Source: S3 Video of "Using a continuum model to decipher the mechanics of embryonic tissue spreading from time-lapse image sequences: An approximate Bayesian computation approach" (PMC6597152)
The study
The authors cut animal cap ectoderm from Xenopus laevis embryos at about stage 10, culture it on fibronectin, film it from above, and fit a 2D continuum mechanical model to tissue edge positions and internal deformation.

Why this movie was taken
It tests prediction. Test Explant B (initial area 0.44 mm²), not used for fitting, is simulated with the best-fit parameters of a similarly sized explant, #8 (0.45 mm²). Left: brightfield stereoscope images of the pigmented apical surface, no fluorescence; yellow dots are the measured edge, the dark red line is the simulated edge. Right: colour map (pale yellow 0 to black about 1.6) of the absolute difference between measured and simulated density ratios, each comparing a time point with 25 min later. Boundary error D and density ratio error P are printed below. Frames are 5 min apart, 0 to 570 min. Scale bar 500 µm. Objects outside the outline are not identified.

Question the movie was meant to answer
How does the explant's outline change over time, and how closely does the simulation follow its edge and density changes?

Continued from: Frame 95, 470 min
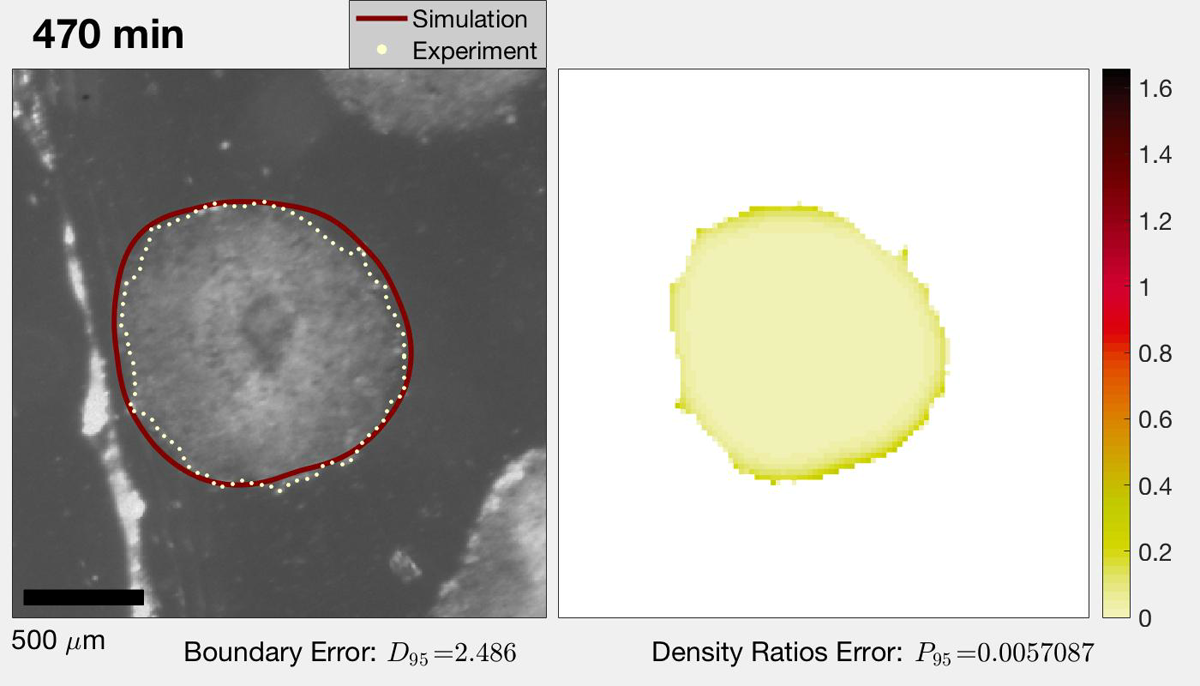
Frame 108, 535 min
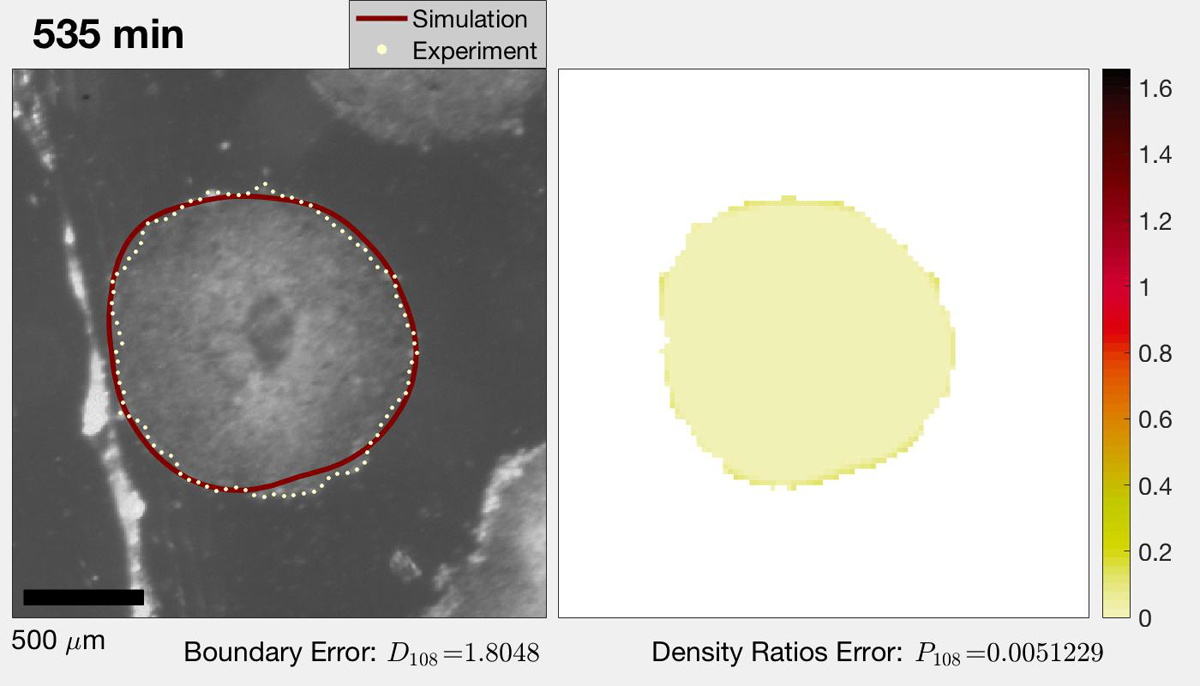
The ectoderm is still spreading all round, and the last lagging cells have nearly closed the gap, leaving a rounded contour. The old flattened stretch and its shoulder advance about 35 to 60 µm, absorbing the kink between them; a small point there reaches toward a stationary faint speck and is probably partly tracking. The side facing the long bright object now gains 35 to 60 µm, filling its hollow, while the lower part of the side facing away gains only 10 to 20 µm. Opposite the flattened stretch, the rim passes over a stationary bright speck, so that advance is real. Late-gripping cells probably now pull comparably to their neighbours, with junctional tension smoothing the rim.

The simulated tissue grows evenly by 20 to 25 µm. D falls from 2.49 to 1.78 at 525 min, then steadies: opposite the old flattened stretch, real cells bulge as much as 70 µm past a shallow concavity that the model retains. P falls only from 0.0057 to 0.0051, although the rim mismatch on the map fades quickly, mostly by 490 min. The fading runs over roughly the 25 min used for each comparison, so it may partly reflect how the map is computed.

The central dark patch does not widen, but its paler core darkens until the ring is becoming a filled oval. That fits continuing local apical constriction or a thicker region, but neither is resolved.

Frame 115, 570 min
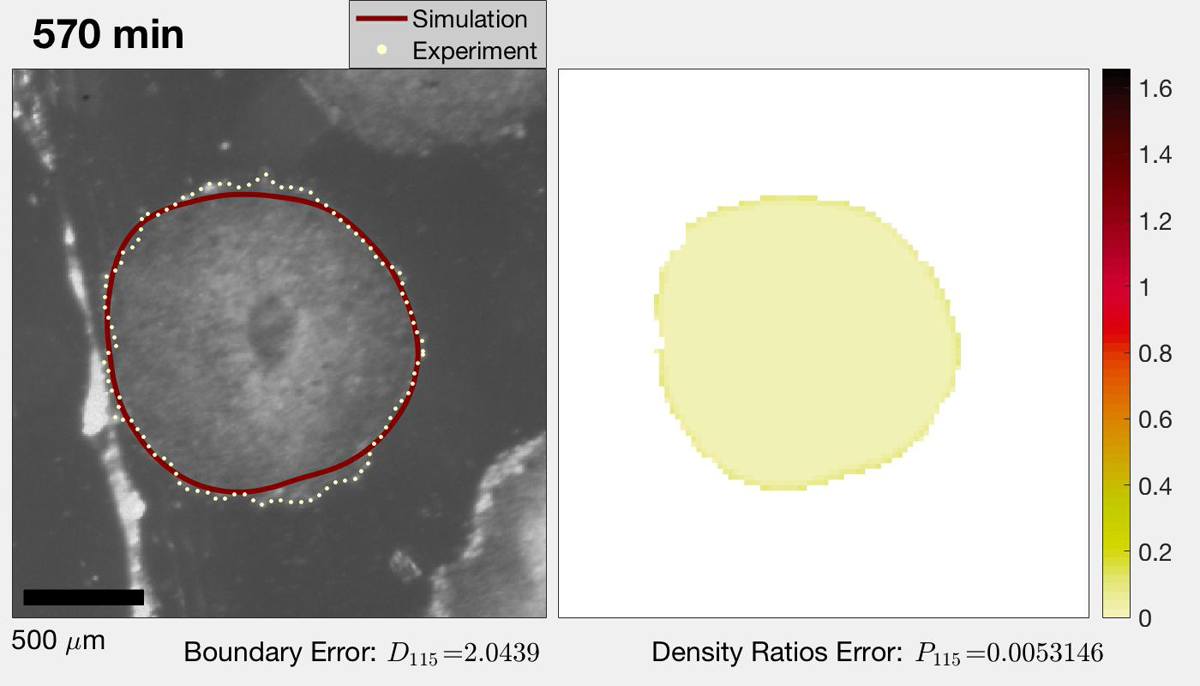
The ectoderm is still spreading with no sign of a plateau, and its real cells now outrun the model. The old flattened stretch gains about 30 to 40 µm, the side opposite about 25 to 30 µm, and most other margins 15 to 35 µm, while the simulated edge moves only 5 to 10 µm. D dips to 1.79 at 545 min, then climbs to 2.04 as the real margin overshoots by 50 to 85 µm at both of those ends. Established adhesions probably sustain traction, while falling tissue stiffness or drag is an alternative the movie cannot separate. The margin facing the long bright object has now reached it, so the traced edge is least certain there.

P stays near 0.005, with mismatch confined to the rim. The central dark patch persists as a filled oval without widening. On the old flattened stretch a bright clump has moved outward with the rim and is probably attached to it, whereas the small point leads to a faint speck that stays still.

Overall, the explant has rounded and widened from about 0.8 to 1.3 mm. Borrowed parameters predict its general spread and 25-min density changes well, but miss local delays and late catch-up.

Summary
The explant is embryonic ectoderm that in other work spreads by gripping fibronectin, pulling at its rim and thinning, rather than by growing. Here it widens from about 0.8 to 1.3 mm over 570 min, tripling in area (0.44 to 1.32 mm²), at a mean of about 0.5 µm/min along a radius. The angular cut outline rounds as hollows fill, mostly after 345 min, probably through uneven grip smoothed by junctional tension. Cells opposite one flattened stretch lead early, while that stretch stalls until about 75 min and then advances piecemeal. Spreading slows to about 0.2 to 0.3 µm/min between 215 and 310 min, when the side facing away from the long bright object scarcely moves, then rises to about 0.7 µm/min after 400 min without a plateau by 570 min. The apparent retreat at 265–270 min is probably an edge-tracking switch, because interior texture does not follow it and the background dims in the same frame. Pigment mottling changes gradually, without visible tears, consistent with a connected sheet, though individual cells, adhesions and the deep layer are not resolved.

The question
The movie answers it partly. The outline becomes larger and rounder, and the simulation predicts the overall extent well: 1.26 mm² at the end against 1.32 measured. It expands too early and too evenly: D rises from 0.26 at 0 min to about 2.7 by 30 min, 3.27 at 270 and 3.61 at 345, then falls to 2.49 at 470 and about 1.78 at 525 as laggards catch up. Part of the fall, at 410 min, comes from the edge tracker jumping to a speck. At 570 min D is 2.04, with real cells 50 to 85 µm beyond the predicted edge at two opposite stretches, because the model slows after about 500 min while the tissue does not. P falls from 0.011 to 0.005, with mismatch mainly at the rim. However, density changes over 25 min are small, so low P is a lenient test, and one explant cannot establish generality.

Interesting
1. Slow middle, fast finish: radial spreading runs at about 0.5 µm/min to 140 min, 0.2 to 0.3 between 215 and 310, 0.45 to 400 and 0.65 to 0.7 afterwards. Pigment beside the stalled side also stops moving from about 165 to 390 min, so the lull is in the tissue. In the same paper's other movies, one smaller explant also has a mid-course lull, whereas a larger one speeds up through most of the film. Maturing adhesions, softening tissue or reduced drag could explain the recovery. I am fairly sure of the change, unsure of the cause. Traction force microscopy, with partial integrin blocking, plus stiffness measurements would separate these.

2. Central dark patch: between about 375 and 470 min a dark ring about a paler core sharpens, and by 570 min the core has darkened into a filled oval about 0.2–0.3 mm across that does not widen as the explant does. Local apical constriction, or a thicker or detached region, is possible. The patch is clear; its cause is a guess. Confocal side views with membrane and myosin reporters, then myosin inhibition, would test it.

3. Paling surface: by 215 min the tissue's brightness above background rises by about three quarters and the contrast of its mottling halves, while the size of the mottles barely changes; both then nearly level off. Superficial cells flatten as this tissue expands in the embryo (PMC4865533), so stretched apical faces probably dilute their pigment. Paler deep cells entering the surface is less likely early, since they stay out of that layer during epiboly (PMC4865533), although the later embryonic outer layer does contain intercalated multiciliated cells (PMC4015847). I am fairly sure of the paling, less so of its cause, since flattening of a domed surface would also change its reflection. Labelled deep cells and tracked apical areas would distinguish these.

